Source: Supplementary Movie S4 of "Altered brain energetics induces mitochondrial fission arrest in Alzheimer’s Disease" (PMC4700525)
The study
The authors examine mitochondrial shape and dynamics in brain tissue from patients and from mouse models of familial Alzheimer's disease, and in cultured mouse neurons, using electron microscopy, fluorescence microscopy and live imaging.

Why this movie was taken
It is the untreated wild-type control in a live-imaging set that also includes neurons from APP mutant mice and wild-type neurons given a GTPase inhibitor. Primary cortical neurons from wild-type embryonic (E17) mice were kept 7 days in culture and stained with TMRM (red), a dye taken up by mitochondria according to their membrane potential. Confocal imaging, 100x oil objective, single red channel, one panel. The methods give one frame per second for 10 min, but this file has only about 175 frames, so its time span and frame interval are unsure. No clock or scale bar is visible in the two frames checked. The legend places the cell body at the top; the signal lies roughly along a horizontal line, so the orientation in this file is unsure.

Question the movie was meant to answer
How do mitochondria in the axon of an untreated wild-type neuron behave over time, in position, shape and number?

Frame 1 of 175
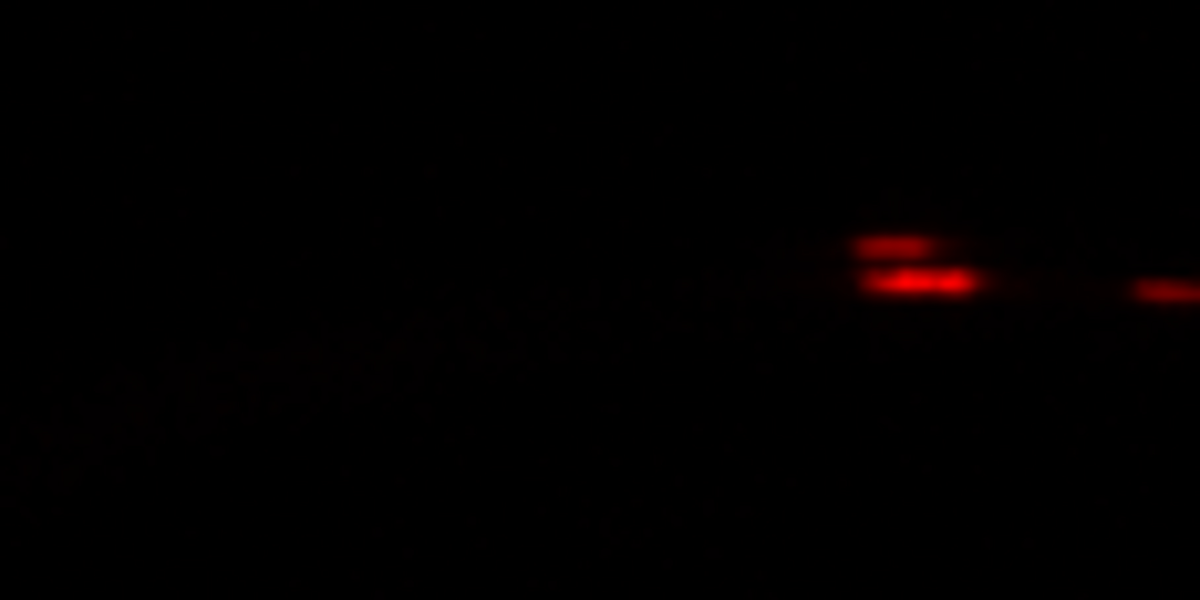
This wild-type cortical neuron supplies its axon with ATP and calcium buffering through separate mitochondria spread along a neurite too thin to see here, because TMRM marks only the organelles. TMRM is a cation that gathers in the matrix as the respiratory chain makes it negative, so signal means a mitochondrion holds its membrane potential. In other neurons, kinesin-1 carries mitochondria outward along microtubules and dynein carries them back, through Miro/TRAK adaptors, while anchors such as syntaphilin hold many in place; Drp1 divides them, and mitofusins and OPA1 fuse them. The movie asks how much of this movement and remodelling an untreated axon shows, as the baseline for the APP mutant and GTPase-inhibited neurons.

At the start, three polarized mitochondria are visible, all rod-shaped and aligned with the presumed axon. Two lie side by side, the longer one much brighter, and a third is cut off by the edge of the field; a long stretch on the other side holds none. The dimmer rods may be less polarized, thinner or slightly out of focus. The brightest rod has two maxima, so it could be one uneven mitochondrion or two touching end to end, and the parallel pair could occupy one axon or two adjacent neurites. One frame cannot show which are moving.

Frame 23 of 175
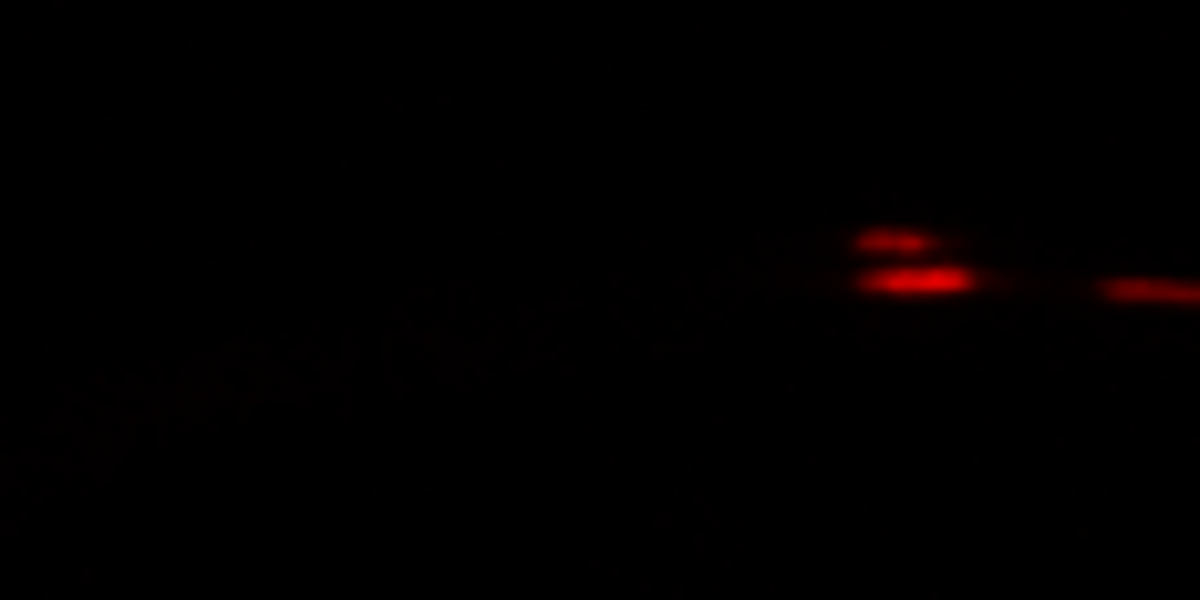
The two side-by-side mitochondria hold their place in the neurite while the third makes one short advance toward them and stops. Its near end moves by about a third of the bright rod's length between frames 5 and 8, then only jitters through frame 23. A step and a pause like this would fit brief motor pulling on a microtubule followed by detachment or docking. Because its far end stays outside the field, though, it could instead have stretched, or a second organelle could have slid in behind it. With the cell body's position unsure, kinesin and dynein cannot be told apart.

The stationary pair is probably anchored, in keeping with other cultured neurons, where most axonal mitochondria are parked at any moment. Both rods keep their TMRM, so they remain polarized; their brightness flickers without a trend. The bright rod's maxima shift and blend but never part, so there is no evidence of fission, and the pair shows no fusion.

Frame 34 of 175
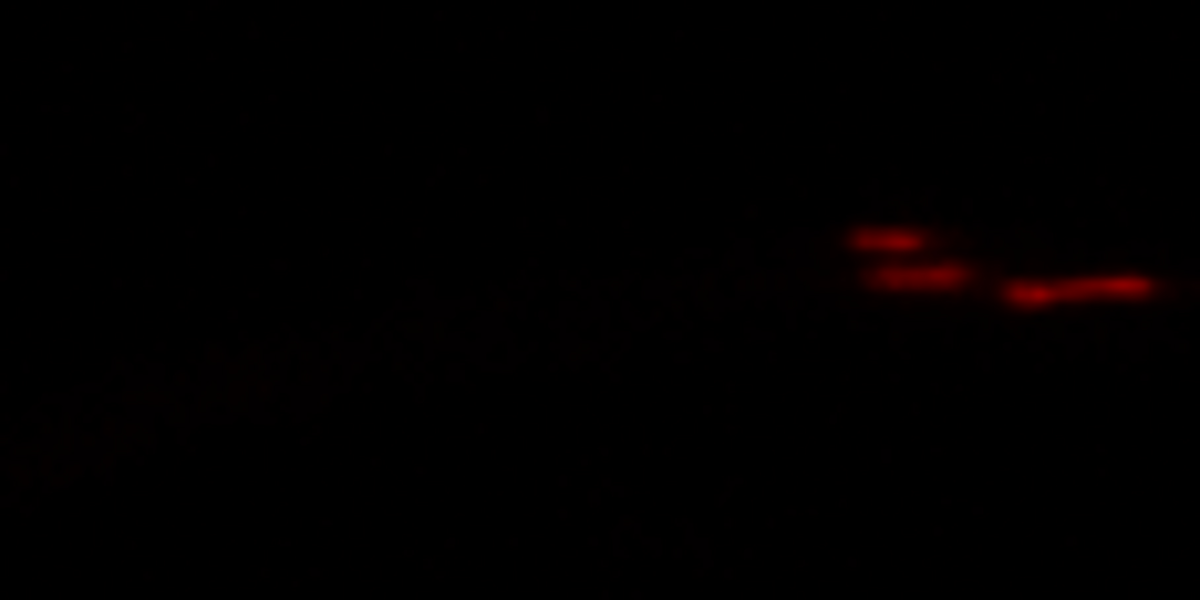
The third mitochondrion leaves its pause and travels as a whole organelle toward the parked pair, most likely pulled by microtubule motors. It stays put until about frame 27, then starts slowly and speeds up, covering most of the bright rod's length by frame 34. Its trailing end is now in view and follows the front, so stretching or a second organelle sliding in behind no longer explains this run. The mitochondrion is longer than either parked one, with a bulbous, slightly bent leading end joined to a thinner middle. That would fit pulling at the front, or a bend in its track, but two organelles linked end to end remain possible. It stops short of contact, so there is no fusion yet.

The formerly brightest rod loses much of its TMRM signal, dropping sharply after frame 25 and lower again by frame 34, while its neighbour changes little. General bleaching is therefore unlikely; partial depolarization or a small shift out of focus could explain it. Both parked mitochondria keep their positions.

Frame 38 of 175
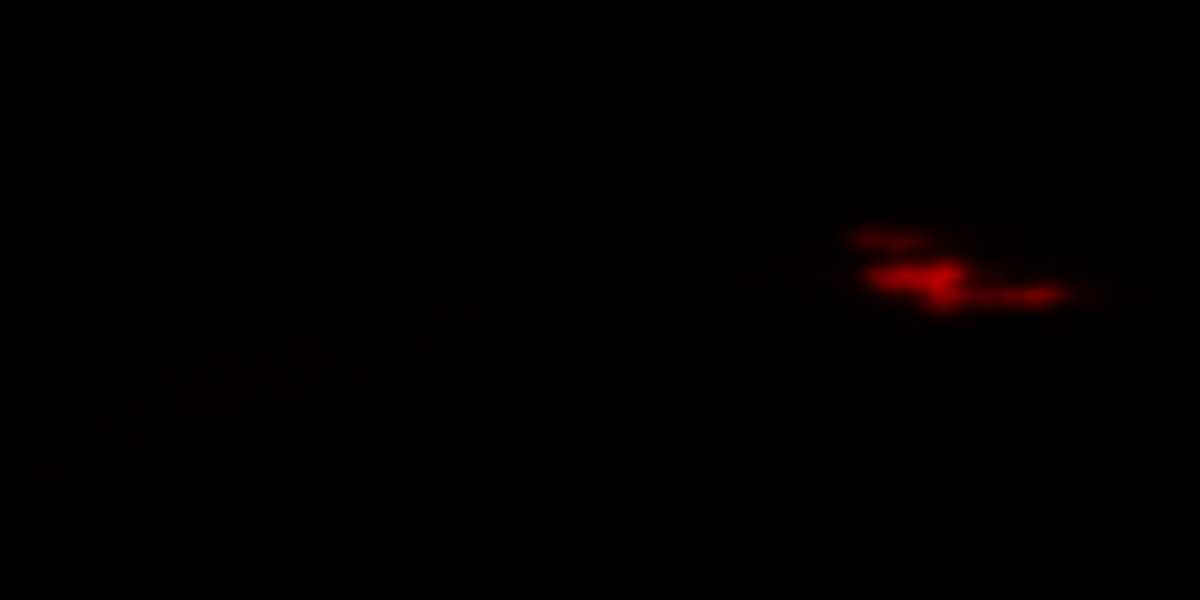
The long mitochondrion keeps running and draws alongside the end of the nearer parked one, still probably under motor pull. After hardly moving between frames 34 and 35, it advances steadily by over a quarter of the parked rod's length per frame. Front and rear move together, so it is carried without stretching or dividing. Its leading end slips beside the parked rod rather than meeting it tip to tip, which suggests a separate track. The two signals merge by frame 38, but overlap below the resolution limit would look the same as contact or fusion, and the runner has not slowed.

The nearer parked mitochondrion regains TMRM signal along its whole length, including the part the runner has not reached, so overlap alone cannot explain it. Its earlier dimming was therefore reversible. Its parked neighbour fades meanwhile, which makes a focus shift plausible, though independent potential changes remain possible. Both parked organelles hold their positions.

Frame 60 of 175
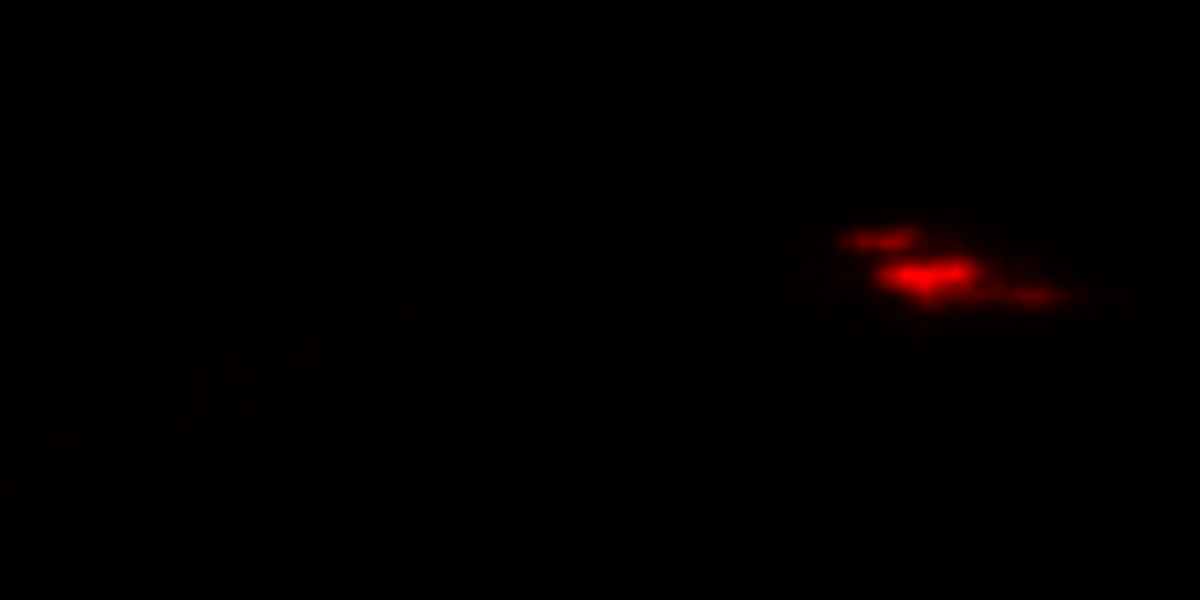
The travelling mitochondrion stalls beside the nearer parked one, then starts forward again. Its front and rear both snap back by about a fifth of the parked rod's length in the single step from frame 38 to 39. It holds there through about frame 57, then advances by roughly a third of that length by frame 60. So abrupt a reversal would fit motors losing grip under elastic tension, or a brief switch between kinesin and dynein; the long hold could be crowding or brief tethering by the neighbour.

Its front slides along the parked rod while that rod creeps slightly the other way, so the two probably remain separate organelles. Close contact or brief fusion cannot be excluded.

The runner's thin middle fades almost out of view around frames 53–56, yet a faint link remains at frame 60 and both ends have advanced, so fission is not shown. From frame 58 to 60 both parked mitochondria and the runner brighten together, which favours a focus change over separate gains in membrane potential.

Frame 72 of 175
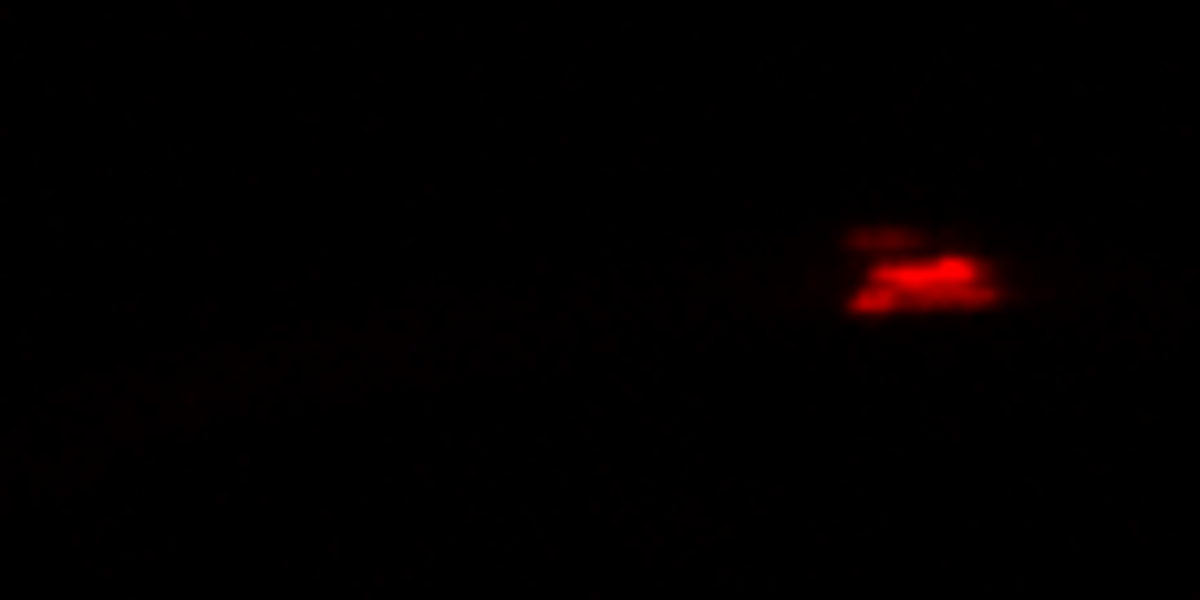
The travelling mitochondrion now passes along the nearer parked one and then loses ground, a stop-and-go run that probably reflects motors gripping and losing their track. Between frames 60 and 66 its front and rear advance together by almost one parked-rod length, and its leading end emerges past the parked rod's far end. It then slips back by roughly 40% of that length by frame 70, and moves slightly forward again by frame 72. Opposing kinesin and dynein could produce this; elastic recoil from a tether to the neighbour or cytoskeleton is an alternative.

The runner keeps its length throughout, and its thin middle is visible again, so its earlier fading was not fission. Because it slides by without dragging the parked rod along, lasting fusion is unlikely, though a transient exchange of contents would not show with TMRM.

The nearer parked rod dims briefly at frame 64 and recovers by 66, while the other gradually fades. Neither leaves its place, so anchoring still fits.

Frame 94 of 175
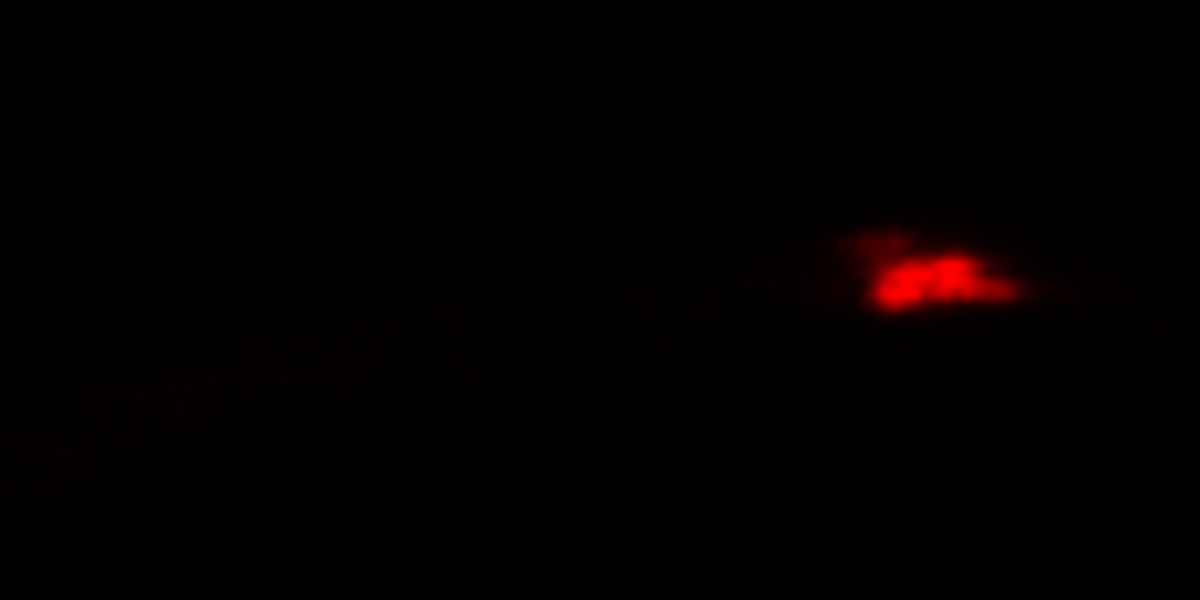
The travelling mitochondrion gives back its last small step and then stalls beside the nearer parked one. By frame 76 its front and rear have both slipped back by roughly 15% of the parked rod's length, most of it in the single step to frame 73. After that it holds almost still through frame 94, with only a slight backward creep that barely exceeds jitter. Its motors may have disengaged, been balanced by opposing motors, or been overridden by a static anchor; syntaphilin alone can stall both kinesin and dynein in a purified system (PMC10011603). In other neurons local calcium promotes such docking, but TMRM does not report calcium.

The stalled runner and its neighbour appear to join at frame 87, separate partly at frame 90 and blend again at frame 94. This reversible merging is better explained by close apposition below the resolution limit than by stable fusion, though brief fusion remains possible. Neither organelle visibly divides.

The other parked mitochondrion is faintest near frame 94 while the close pair stays bright, so general dye loss is unlikely; a focus shift or partial depolarization could explain it.

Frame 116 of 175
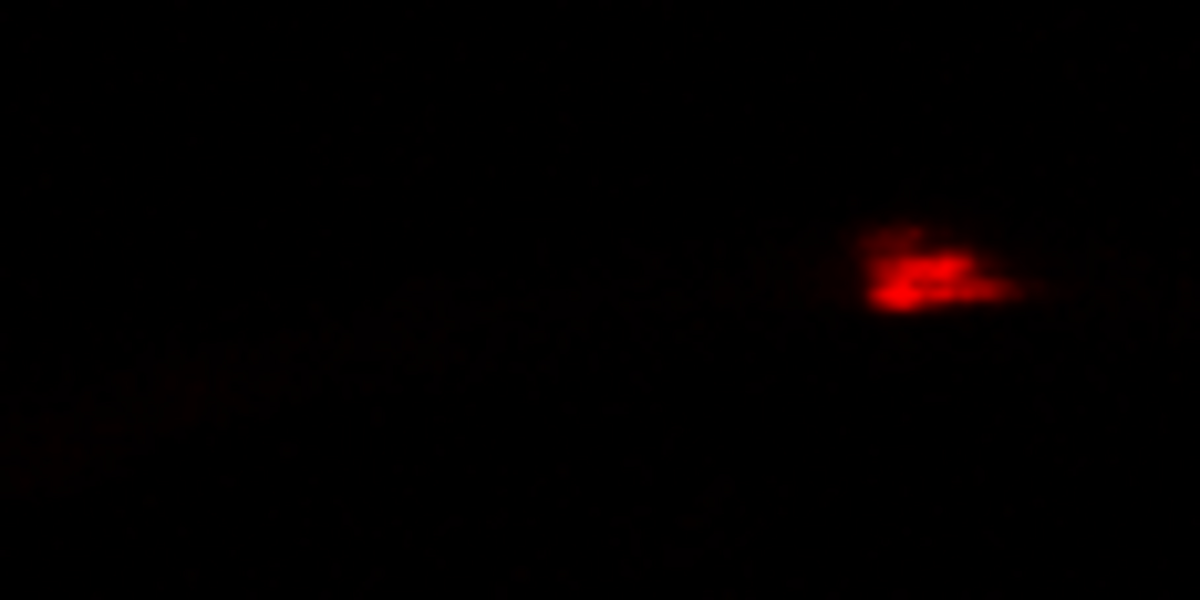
The travelling mitochondrion stays stalled through frame 116 apart from one brief lunge, and it now separates visibly from the nearer parked one. At frames 107–108 its front and rear both jump forward by roughly 10–20% of the parked rod's length, then fall back by about frame 110. A push and return like this would fit motors that still pull against an elastic restraint, so the stall is probably anchoring or balanced force rather than total motor loss.

The parked rod shifts the same way, by roughly 10–15% of its length, but from frame 104, a few frames before the runner moves; it starts to slip back at frame 109 and has nearly recovered by 116. The different start favours two separate organelles, while the shared return leaves a mechanical link possible. The second parked mitochondrion does not follow, so axon drift is unlikely. A dim gap lies along much of the line between the two rods from about frame 103, and the blending at the bulbous end by frame 116 is again probably optical overlap. A brief content exchange cannot be ruled out.

The runner's thin part looks beaded but keeps its signal, so there is no clear fission. The parked rod dims around frames 96–101 and recovers by 105, which fits a focus shift or a reversible potential change. The other parked mitochondrion stays faint but visible, and creeps slightly against the runner's earlier direction.

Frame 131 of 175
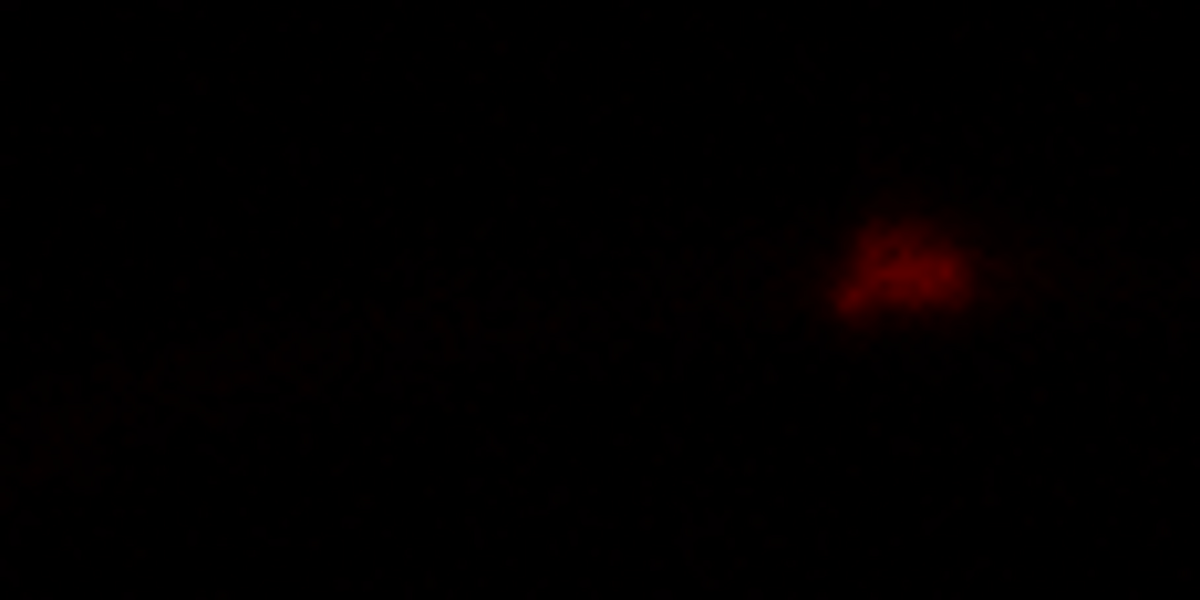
The travelling mitochondrion ends its long stall. It stays beside the nearer parked one through frame 129, and at frame 130, while outlines are still readable, its front and rear both step forward by about a fifth of the parked rod's length. The two parked mitochondria hold their places, so this is renewed transport of the whole organelle, probably by re-engaged motors or a released anchor, and not drift of the axon.

At frames 120–126 both rods of the close pair brighten and blend into one mass and the second parked mitochondrion brightens too, but the two rods can be told apart again by frame 129. That argues for close apposition with saturated signal, not stable fusion, and the shared change suggests focus.

By frame 131 all three mitochondria lose most of their TMRM signal and their sharp outlines together. Dimming with blurring best fits the axon shifting out of the focal plane. Simultaneous depolarization is less likely, because it should dim the organelles without smearing them, although released dye could add local haze. Membrane potential cannot be judged from this frame. A faint spot, probably the runner's bulbous front, now lies about a third of the parked rod's length ahead of its stalled position; its rear is no longer distinct. Neither fission nor fusion can be resolved here.

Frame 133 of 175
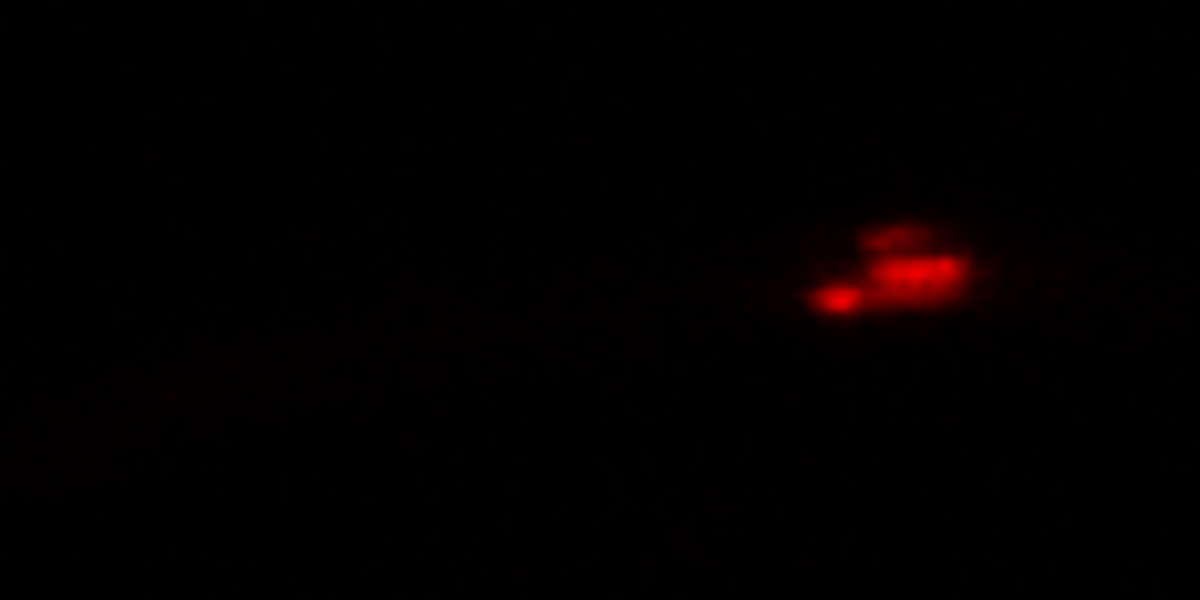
The travelling mitochondrion continues its run past the parked pair and is carried as a whole organelle. Its bulbous front advances by roughly 15% of the nearer parked rod's length between frames 131 and 132, then holds at 133, now clearly beyond that rod's end. When outlines return at frame 133, its rear has also come forward, by about half a parked-rod length since frame 129, nearly as much as the front. Motors that move both ends together need only have overcome or lost the anchor; the body has hardly stretched.

A dimmer, thin part still runs from the bulb back along the nearer parked rod, so the runner probably remains one long organelle, with no clear fission. The parked rods stay put, so the runner slides past its neighbour without dragging it, which again argues against lasting fusion.

All three mitochondria regain TMRM signal and sharp outlines together at frame 133. Such an abrupt shared recovery supports the axon returning to focus, not collapse and restoration of membrane potential, and shows that all three are still polarized.

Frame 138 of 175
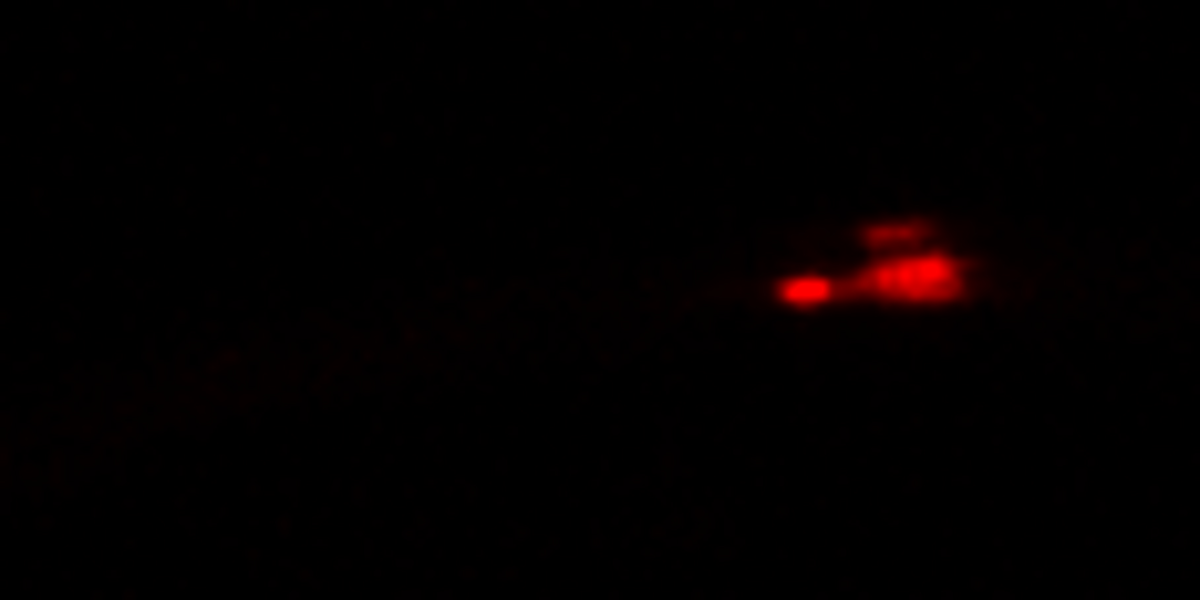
The travelling mitochondrion is being pulled out from its parked neighbours, and its body appears to stretch rather than follow. Its bulbous front moves steadily ahead on every frame, about a third of the nearer parked rod's length in all, with no reversal. The strip of signal beside the parked rod, presumably the runner's rear, keeps its far end in place. This differs from the earlier runs, when front and rear moved together. Motors are probably pulling on the front while the rear is held by an anchor or by contact with the neighbour.

A thin, faint neck spans the growing gap, weak at frames 136–137 but visible at 138, so fission is not shown. Pulling can thin a mitochondrion into a tubule, and Drp1 could later cut it. Two linked organelles now separating, or a rear fused to the parked rod, remain possible.

The bulb stays strongly TMRM-positive, so the moving part remains polarized. Both parked mitochondria hold their positions.

